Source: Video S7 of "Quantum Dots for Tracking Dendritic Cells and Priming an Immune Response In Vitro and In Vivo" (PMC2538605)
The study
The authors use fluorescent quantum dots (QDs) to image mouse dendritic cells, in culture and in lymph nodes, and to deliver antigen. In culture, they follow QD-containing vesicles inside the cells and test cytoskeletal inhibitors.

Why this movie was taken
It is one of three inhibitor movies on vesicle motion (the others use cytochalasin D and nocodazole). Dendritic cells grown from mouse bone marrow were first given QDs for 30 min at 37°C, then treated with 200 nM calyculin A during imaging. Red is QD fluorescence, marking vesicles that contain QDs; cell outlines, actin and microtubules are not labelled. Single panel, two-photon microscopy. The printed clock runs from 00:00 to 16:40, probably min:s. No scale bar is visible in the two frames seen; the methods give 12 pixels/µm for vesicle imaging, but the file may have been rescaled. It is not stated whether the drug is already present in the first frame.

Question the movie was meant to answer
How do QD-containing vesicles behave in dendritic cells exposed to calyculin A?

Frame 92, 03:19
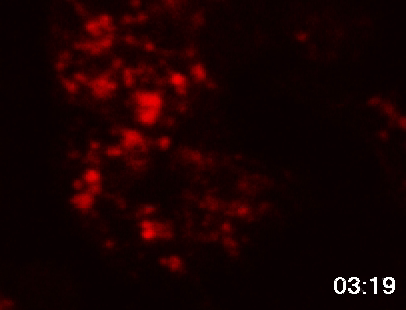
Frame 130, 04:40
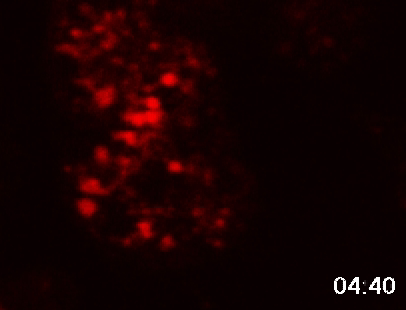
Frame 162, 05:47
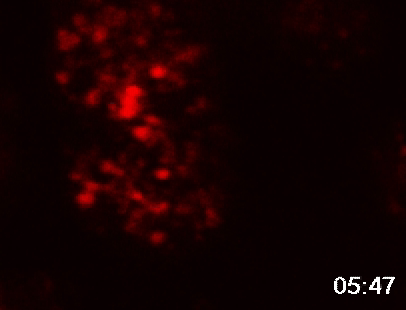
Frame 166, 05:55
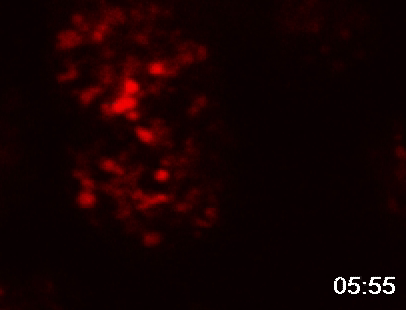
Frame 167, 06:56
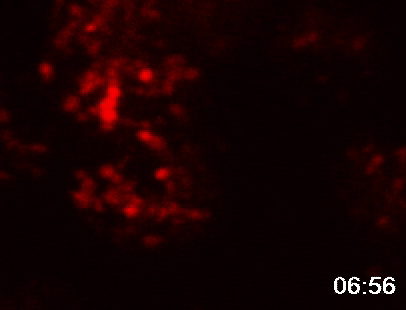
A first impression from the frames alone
One compartment of a touching pair seems to turn into tubules while its partner stays round. Seen: by 04:38 the upper member of the outer-flank pair has an inward tail. At 04:54 to 05:13 it is a tapered rod with one limb pointing outward and up and an arc running inward. By 05:30 its bright round body is gone and a thin strand leaves from the same place. The partner, almost touching it, stays round and bright. Inference: one endosome may be emptying into tubules while an adjacent endosome does not, so tubulation would depend on compartment identity rather than on a cell-wide state. In dendritic cells, tubulation of antigen-bearing compartments is linked to moving MHC class II to the surface, so selective tubulation would matter. Its onset about two and a half minutes after the caption is suggestive, but the drug link is unproven.

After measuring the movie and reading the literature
One labelled compartment stretches while its neighbour stays round
In one pair in one dendritic cell, a quantum-dot-filled compartment stretches, appears joined to a thin strand and dims while its neighbour stays round, but whether its contents entered the strand, and whether compartment type or drug is the cause, cannot be settled from this movie.

Dendritic cells keep swallowed material in round compartments that can also send out tubules. The first reader proposed that one of a touching pair empties into tubules while its neighbour does not, so that tubulation depends on compartment identity. This rests on one pair in one cell in one movie. The tests that would settle it, a z-stack, a membrane or lysosome label and a vehicle control, cannot be run here. The tests I could run came out mixed or against simple emptying.

The shape change is real. The upper compartment is compact until about frame 108 and then a rod. A thin arc is visible at its inner end from about frame 123-128, a bead moves inward at 143-147, and by 153-158 a strand of about 95 pixels crosses the cell. Random paths rarely look as continuous at frames 134, 144 and 154-160, though at 128 they often do. The neighbour stays round, with nearly unchanged signal. The elongation starts earlier than described, and the body dims rather than disappears.

Signal transfer is not shown. One choice of windows gave equal loss and gain, about 20,000 units each. Other reasonable windows give gain-to-loss ratios of 0.88 to 2.04, and one shows strand gain with no body loss. Most of the gain comes before most of the loss, and the cell centre brightens far more than the body dims. Dimming is not special either: among seven other tracked peaks, one lost 74% and another 25%. Focus change or supply from other compartments therefore remains open.

The drug link is weak. A faint curved strand borders the dark oval at frames 1-6, before the caption, though it clearly exceeds random placement only at frame 3. None of five other movies showed the same event in sampled frames, but this was judged by eye because my detector failed as a control.

The source paper uses the movie to say that vesicle motion continues under calyculin A, with occasional longer paths. The text passages and Figures 2, 3, 4 and S3 do not show tubules. The nearest paper I opened already reports tubules extending and detaching from loaded endosomes in bone-marrow dendritic cells; conversion of globular endolysosomes to tubules is also known.

What is seen is unequal behaviour of one pair. What is untested is transfer, identity, mechanism and drug cause. I judge ordinary tubulation most likely (about 0.5), with an out-of-plane strand close behind (about 0.3).

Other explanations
1. Separate strand or chain of vesicles coming into the plane while the upper body tilts out (about 0.3). For: gain and loss out of step, broad central brightening, another bright compartment losing 74%, dark oval becoming crossed by signal as the cell contracts. Against: inward bead at 143-147 from the body side; partner and the spot near (172,172) stay within 3%.
2. Strand mainly fed by the upper cluster or by fusion of several compartments (about 0.12). For: arc reaches the cluster, junction forms at 153-158. Against: near end stays at the pair.
3. Calyculin-caused tubulation as the sole cause (about 0.05). For: main events follow the caption. Against: thin strand at frames 1-6, which is faint and clearly above random placement only at frame 3; no vehicle-only movie.
4. Display, saturation, splice or bleaching artefact (under 0.03). Against: no saturation in sampled frames, no repeats, stable partner.

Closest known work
Nearest: PMC7156633, opened. Same: bone-marrow dendritic cells, live imaging of endosomes loaded with an endocytosed label, tubules that extend and detach, or fail to detach without kinesin-1 or with nocodazole. Differs: WGA label, early endosomes, no calyculin, no touching-pair comparison in the passages read. Left as new: only one image series of unequal behaviour in a touching QD-loaded pair.
PMC6913987, opened: LPS turns globular endolysosomes of macrophages and dendritic cells into tracer-filled tubules, with MHC II on dendritic cell tubules; stimulus lasts hours.
PMC8325962, opened: JIP4-dependent tubules from macropinosomes in RPE-1 cells.
PMC8203412, opened: Rab10 tubules from unclosed cups in macrophages.
Two searches aimed at calyculin A found no paper on endosome tubulation under it; that is not proof of absence.

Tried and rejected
Equal gain and loss as proof of transfer: rejected, because other reasonable windows give ratios of 0.88-2.04 or no loss at all. Dimming as a mark of tubulation: rejected, one other compartment lost 74%. Watershed of the upper body overstated its loss because limbs split off; replaced by a fixed box. Ridge-length count linked puncta and gave its longest ridges in the blurred S4 control. Central-region sum as strand signal: includes unrelated brightening. Onset after the caption as drug evidence: weakened by the strand at frames 1-6.

